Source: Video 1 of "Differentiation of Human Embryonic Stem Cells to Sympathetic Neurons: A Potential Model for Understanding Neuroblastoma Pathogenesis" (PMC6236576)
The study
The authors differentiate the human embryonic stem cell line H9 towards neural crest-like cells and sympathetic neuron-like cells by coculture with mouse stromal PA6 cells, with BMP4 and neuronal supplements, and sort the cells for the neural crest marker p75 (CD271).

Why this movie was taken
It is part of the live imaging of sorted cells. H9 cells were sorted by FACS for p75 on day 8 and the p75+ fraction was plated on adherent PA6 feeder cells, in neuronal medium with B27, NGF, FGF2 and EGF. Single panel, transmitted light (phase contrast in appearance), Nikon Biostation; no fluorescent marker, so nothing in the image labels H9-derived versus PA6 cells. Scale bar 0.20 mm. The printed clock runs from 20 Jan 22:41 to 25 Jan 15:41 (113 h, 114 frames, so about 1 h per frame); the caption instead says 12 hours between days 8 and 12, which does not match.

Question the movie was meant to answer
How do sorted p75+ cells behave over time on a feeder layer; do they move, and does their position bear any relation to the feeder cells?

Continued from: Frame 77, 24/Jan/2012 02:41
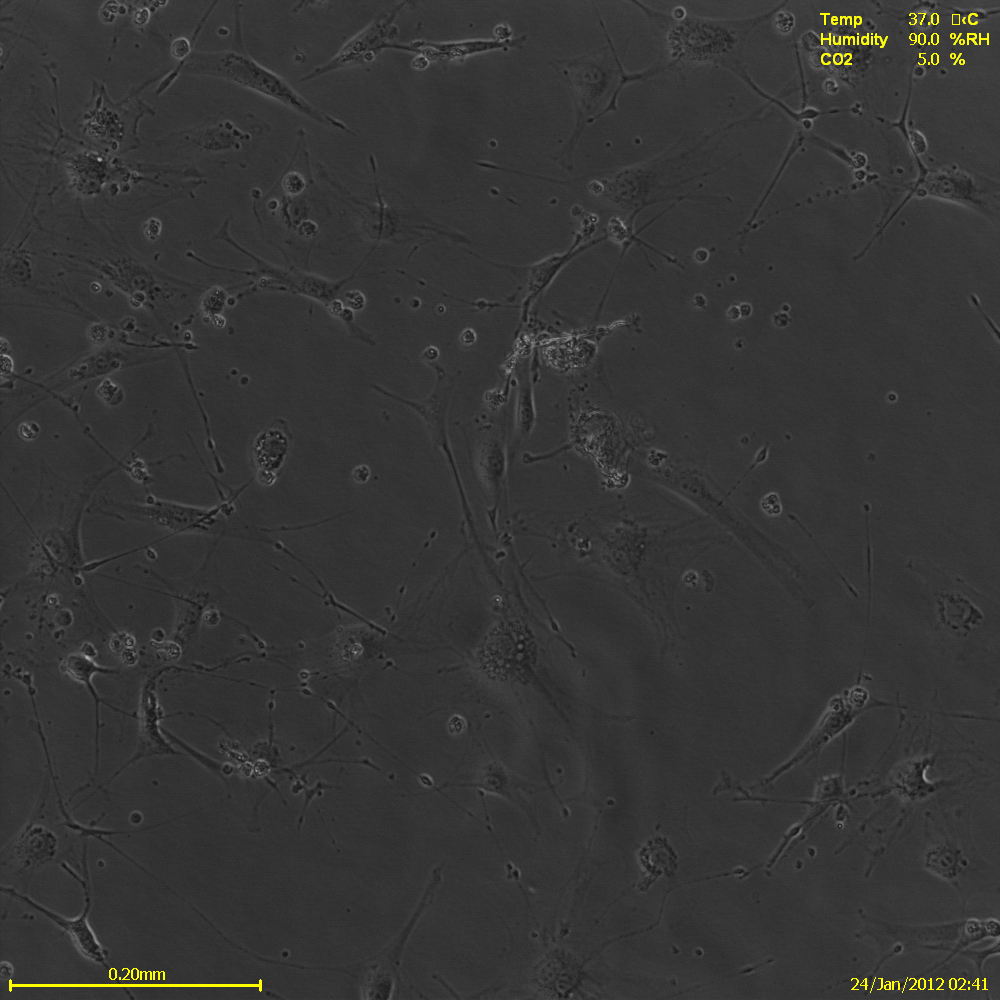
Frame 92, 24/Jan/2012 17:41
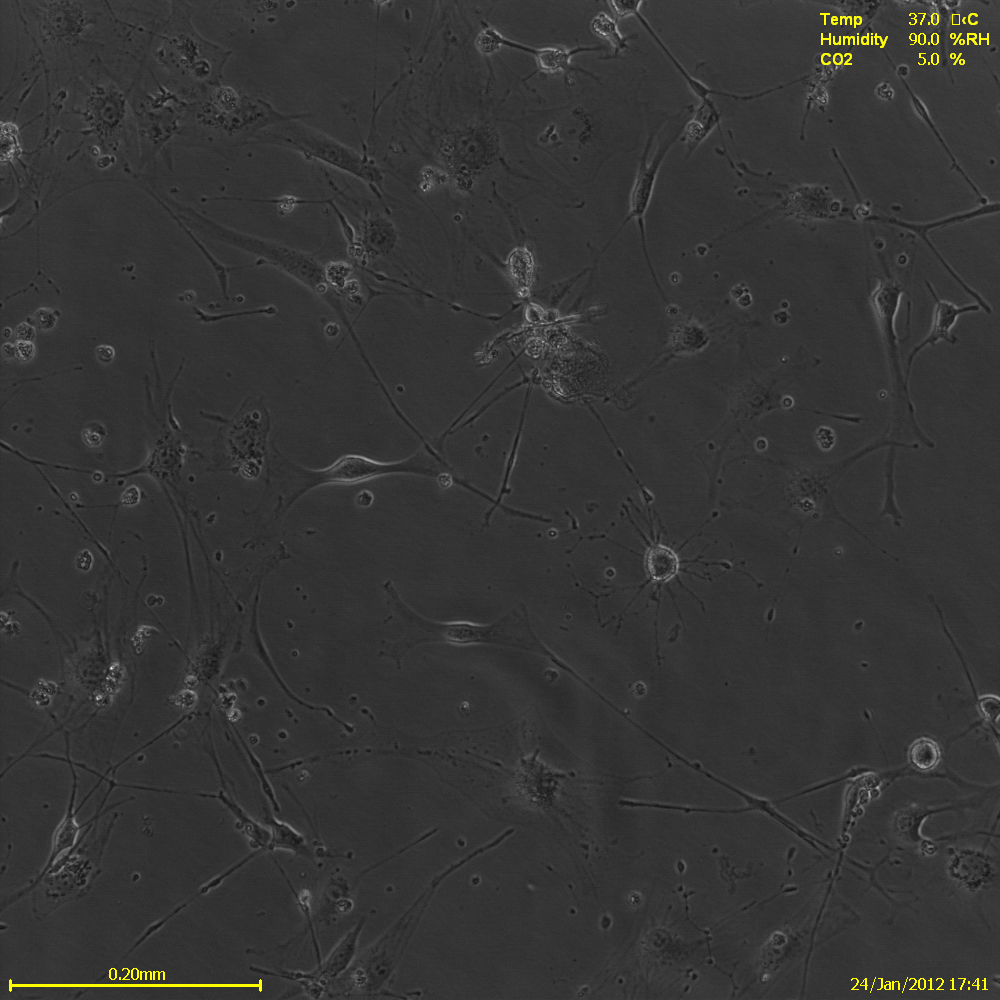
Attached cells keep migrating while they sweep the remains of failing cells together. The degenerating mass joins the refractile central group by 04:41 as a ragged line, then compacts by 14:41 into one clump with straight processes anchored around it. Traction from attached cells probably does this, so the clump is not evidence of feeder preference.

Below it, a spindle cell travels about 85 µm along a long, pre-existing process between 10:41 and 14:41, then turns aside, and by 17:41 has flattened about 100 µm away with that process trailing behind. The vesicle-packed cell moves about 105 µm by 12:41, then slows, confirming that it is functional after attaching.

Right of this route, a broad cell, probably the former spiky one, pulls into arched lobes at 10:41 and is a sphere on radial fibres by 11:41, its second rounding. It has not divided in six hours. Another broad cell, at lower right, rounds by 04:41, loses its fibres and stays single for 13 h, so ordinary mitosis is unlikely.

Further right, a flat cell with one visible nucleus gives way between 12:41 and 13:41 to two refractile bodies pressed together. They lie about 90 µm apart by 14:41 and both re-spread broadly by 17:41. This is the best division candidate so far, though a hidden cell is possible.

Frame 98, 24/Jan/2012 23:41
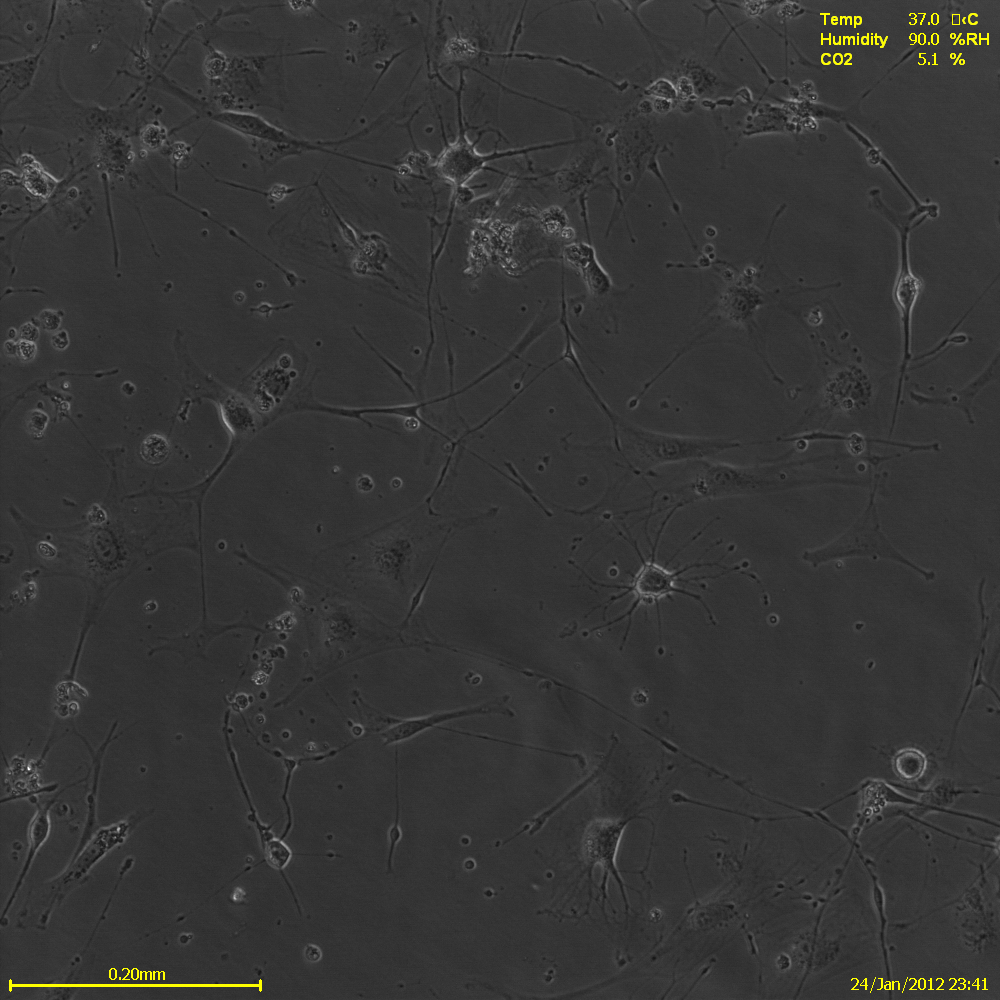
A probable feeder cell shows that a neuron-like outline can be a passing contractile state. The flat, granular cell above the central clump becomes a refractile star by 18:41, is flat again by 20:41, and is multipolar once more from 22:41, if it is one cell throughout. My earlier use of multipolar shape as the most neuron-like feature was therefore too generous. The debris clump shifts roughly 60 µm toward this cell, about half of it after 22:41, which fits traction through shared strands.

Left of the centre, a spindle cell walks about 110 µm away by 20:41 while its rear stays anchored, drawing the process out to roughly 190 µm. The process then thins and the body flattens, consistent with slackening or release.

The radial-fibred sphere has not divided 12 h after rounding. By 23:41 it is angular, with one thickened process, so early re-spreading is plausible and mitosis unlikely. The lower-right sphere also stays single. At right, a bipolar cell holds its position within about 40 µm, without an obvious broad feeder beneath it.

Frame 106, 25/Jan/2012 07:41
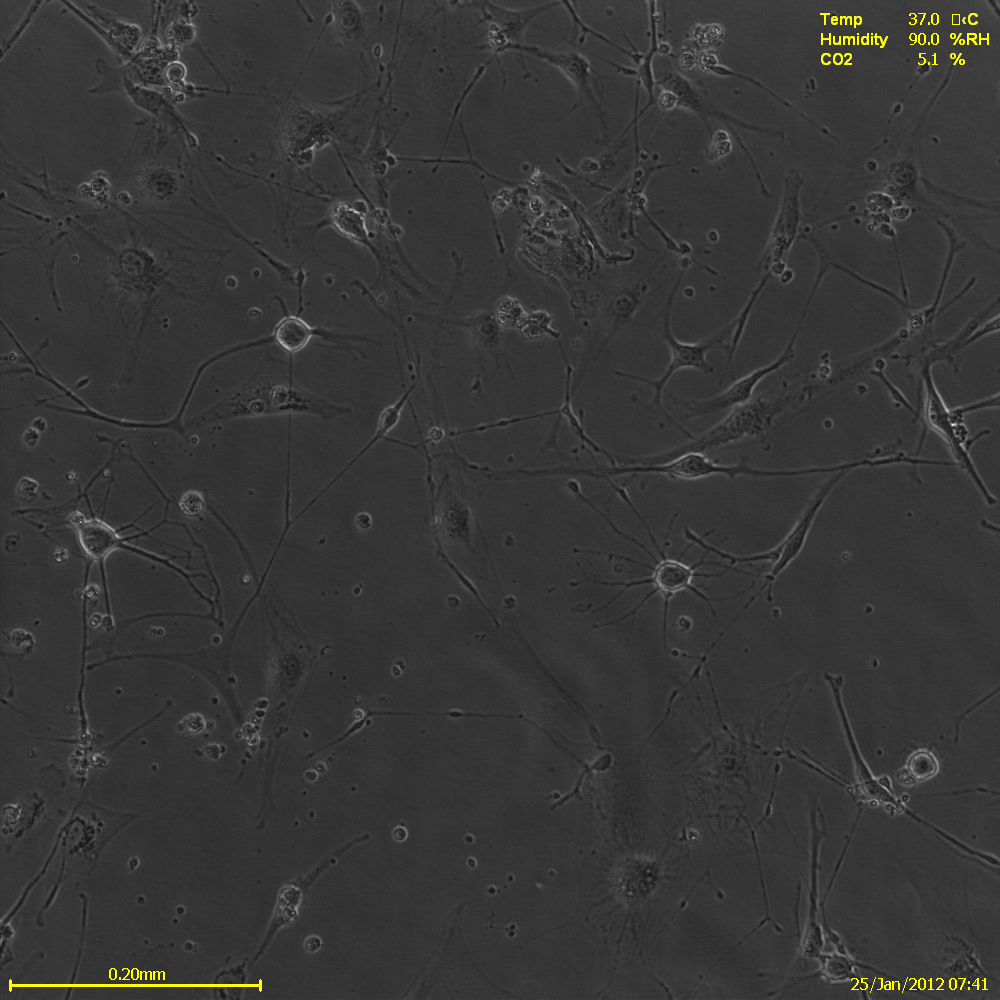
Attached cells repeatedly cycle between flat and contracted forms, while some bodies advance along existing processes. The star-shaped probable feeder above the debris clump becomes a spiky sphere by 03:41 and is flat and granular again by 07:41, having shifted about 120 µm without visible division. This is strong evidence for reversible, probably actomyosin-driven, rounding. At left, a refractile star framed by branched strands now occupies the site of a flat cell, perhaps another such contraction.

Left of the centre, two overlapping cells separate: a coarsely granular one spreads, while its partner, already compact by 02:41, is a sphere by 07:41, held by a straight thread about 140 µm long. A small bipolar cell, probably the former tripod, travels roughly 60 µm along a strand joining that thread after 04:41.

The bipolar cell at right was not settled: it probably descends about 100 µm along its own lower process. The older radial-fibred sphere remains unspread 20 h after rounding, so my suggestion of early re-spreading was premature. That exceeds the roughly 15 h it probably spent rounded on 23 Jan, so failing viability becomes likelier, though unproven. No stable feeder preference emerges.

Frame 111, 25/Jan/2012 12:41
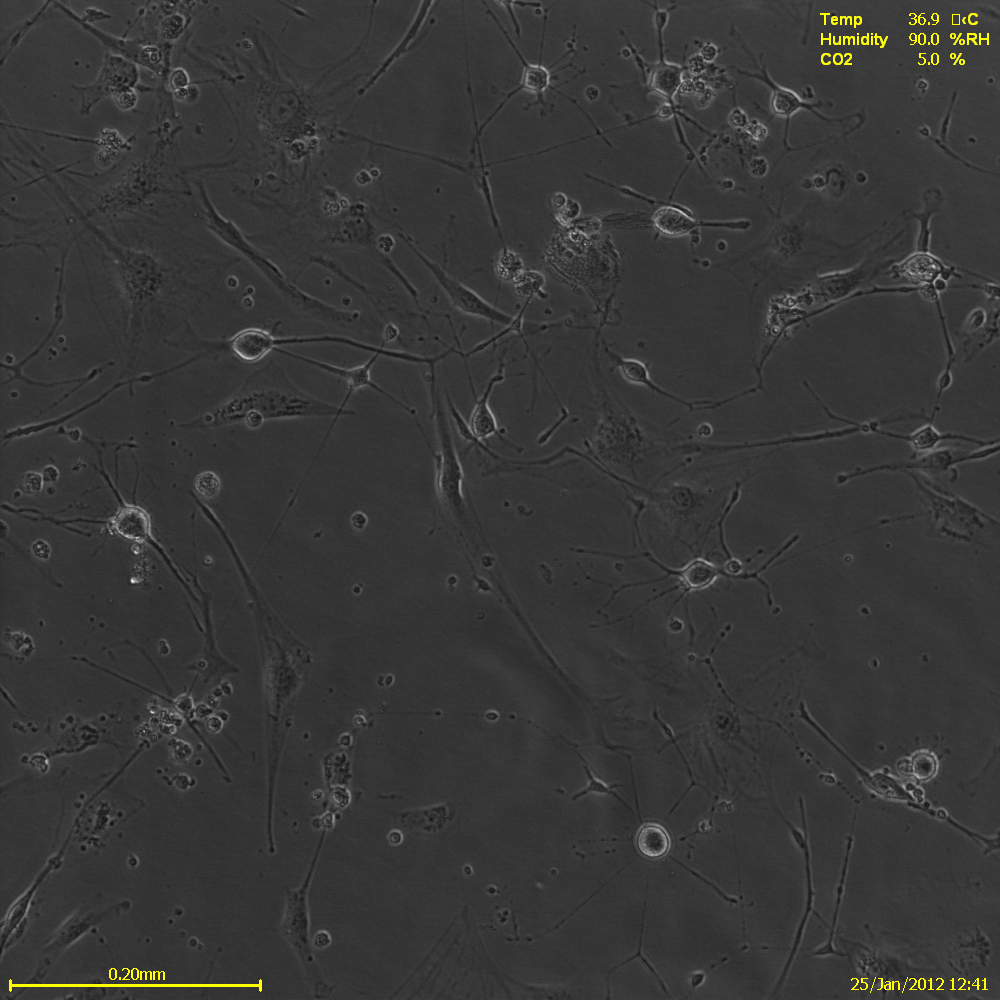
The attached cells cycle between flat and contracted shapes faster than earlier examples suggested. Between the upper-left group and the debris clump, two neighbouring cells round up on radial fibres, then re-spread singly by 12:41. The upper one, the former star-shaped feeder, completes this in about 3 h, so one cell contracts and flattens repeatedly. Near the bottom, the vesicle-packed cell contracts onto a meshwork of fibres by 09:41 and is a smooth sphere from 10:41. It has not divided by 12:41, but two hours is too short to exclude mitosis.

Right of the centre, the bipolar cell on the very long process flattens within an hour, and a stellate and a spindle neighbour flatten too; one of them, probably the spindle, is compact and bipolar by 11:41. Rapid actomyosin and adhesion changes could explain this; shape alone again cannot identify neurons.

The older radial-fibred sphere is slightly oval with thicker processes, some of which belong to a touching neighbour, but its body is still rounded and refractile 25 h after it formed. It has neither divided nor re-spread. The thread-held sphere also re-polarises. No stable feeder preference emerges.

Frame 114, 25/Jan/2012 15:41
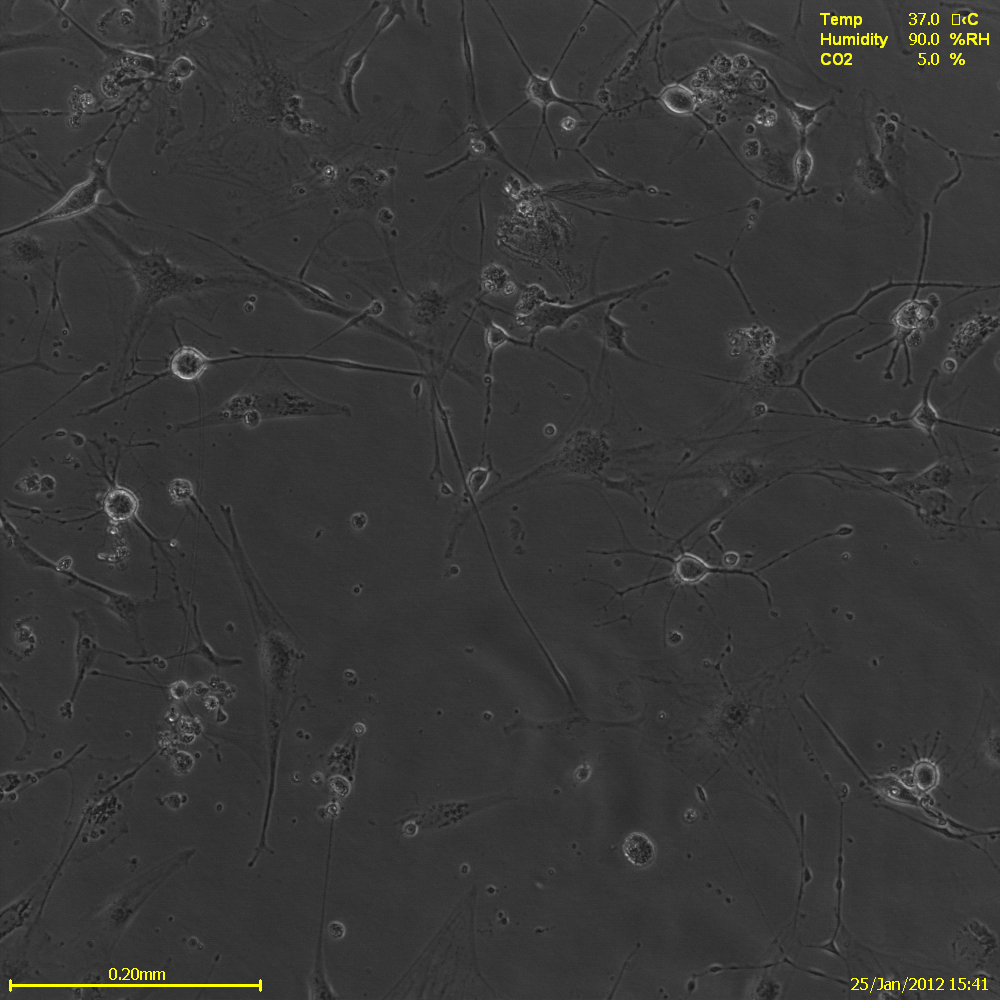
The culture ends still mobile, with cells keeping some processes and abandoning others. Right of the centre, the bipolar cell beside the debris-laden cell advances about 110 µm in 3 h, fastest in the first and last hours. Its rear process stretches, then stays behind as a beaded strand, so strands can be relics of passing cells. At left, the bipolar cell backs away about 50 µm and rounds up, while its process to the centre holds.

Near the centre, a compact cell gives way at 14:41 to two small, equal rounded bodies pressed together, as expected of a cell completing division. By 15:41 only one refractile body is clear, below the site; the stellate cell above, joined to it by a beaded thread, was already present beside the pair. Division is therefore plausible, but its second product cannot be followed.

The bottom, vesicle-packed sphere stays single 5 h after rounding, turns granular and loses its fibres, favouring failing viability over mitosis. The two older spheres also remain rounded, 28 and 35 h after they formed. Overall, attached cells moved actively, but unlabelled identities and short-lived contacts leave feeder preference unproven.

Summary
This coculture combines sorted human p75+ cells with mouse PA6 feeders, which are known to supply neural-promoting signals; NGF, FGF2 and EGF support survival and growth. On 20 Jan at 22:41 the culture was sparse, with many rounded, weakly attached or dying cells. Within five hours attached cells, including probable feeders, were migrating at about 20 µm per hour, making and breaking contacts. By 23 Jan 06:41 long strands linked many cells, and some bodies moved along existing processes. At 13:42 that day a probable medium change, with humidity briefly at 84%, swept away loose cells while most process-bearing cells held. They rebuilt processes within an hour, but the long strands and the lower-left pair were gone by 24 Jan 02:41. Broad cells later occupied more areas, and attached cells cycled between flat, star-shaped and spherical forms. A few cells probably divided (23 Jan 02:41, 24 Jan 13:41, perhaps 25 Jan 14:41). At 25 Jan 15:41 compact cells with branched processes and broad cells coexisted, still mobile, consistent with adhesion turnover and actomyosin contraction.

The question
The movie answers this partly. Attached cells clearly move, but the moving p75+ cells cannot be identified, because nothing separates them from PA6 and shape proved unreliable. Movement is evident from 20 Jan 22:41 to 21 Jan 15:41 and continues to 25 Jan 15:41. A relation to feeders is not shown. Compact cells gathered beside the upper spread cell from 22 to 23 Jan, but loose material left at 23 Jan 13:42, membership turned over, and that spread cell itself had probably degenerated by 24 Jan 02:41. Contacts lasted hours, probable feeders moved too, and some process-bearing cells lay on apparently bare substrate. With one field and no feeder-free control, preference is neither shown nor excluded.

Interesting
First, cells round into spheres on radial fibres and re-spread singly. One broad cell was round from 23 Jan 00:41, began to elongate at 14:41, was flat by 16:41, and probably rounded again on 24 Jan at 11:41; another cycled repeatedly, once in about 3 h on 25 Jan. Two spheres stayed round to the end, 28 and 35 h, so recovery is not certain. Reversible actomyosin contraction fits, as interphase cells that lose adhesion can round this way (PMC10165398). I am fairly confident of the reversibility, less so of the cause. Low-dose blebbistatin or a ROCK inhibitor, with histone and viability reporters, would test it.

Second, bodies travel along existing processes, as on 23 Jan 06:41–12:41, resembling neuronal translocation; others leave strands behind as relics. I am moderately confident of the movement, but not that strands guide it. Labelled H9 cells, nuclear and centrosome reporters, and laser cutting of strands would help.

Third, a loose sphere that appeared with the medium change attached, spread by 23 Jan 22:41 and proved packed with vesicles; on 25 Jan it rounded again and turned granular. It could be a PA6 cell storing lipid, or one holding ingested debris or stress vacuoles. The vesicles are clear, their content unknown; BODIPY, lysosomal dye and a human nuclear antigen stain would distinguish these.

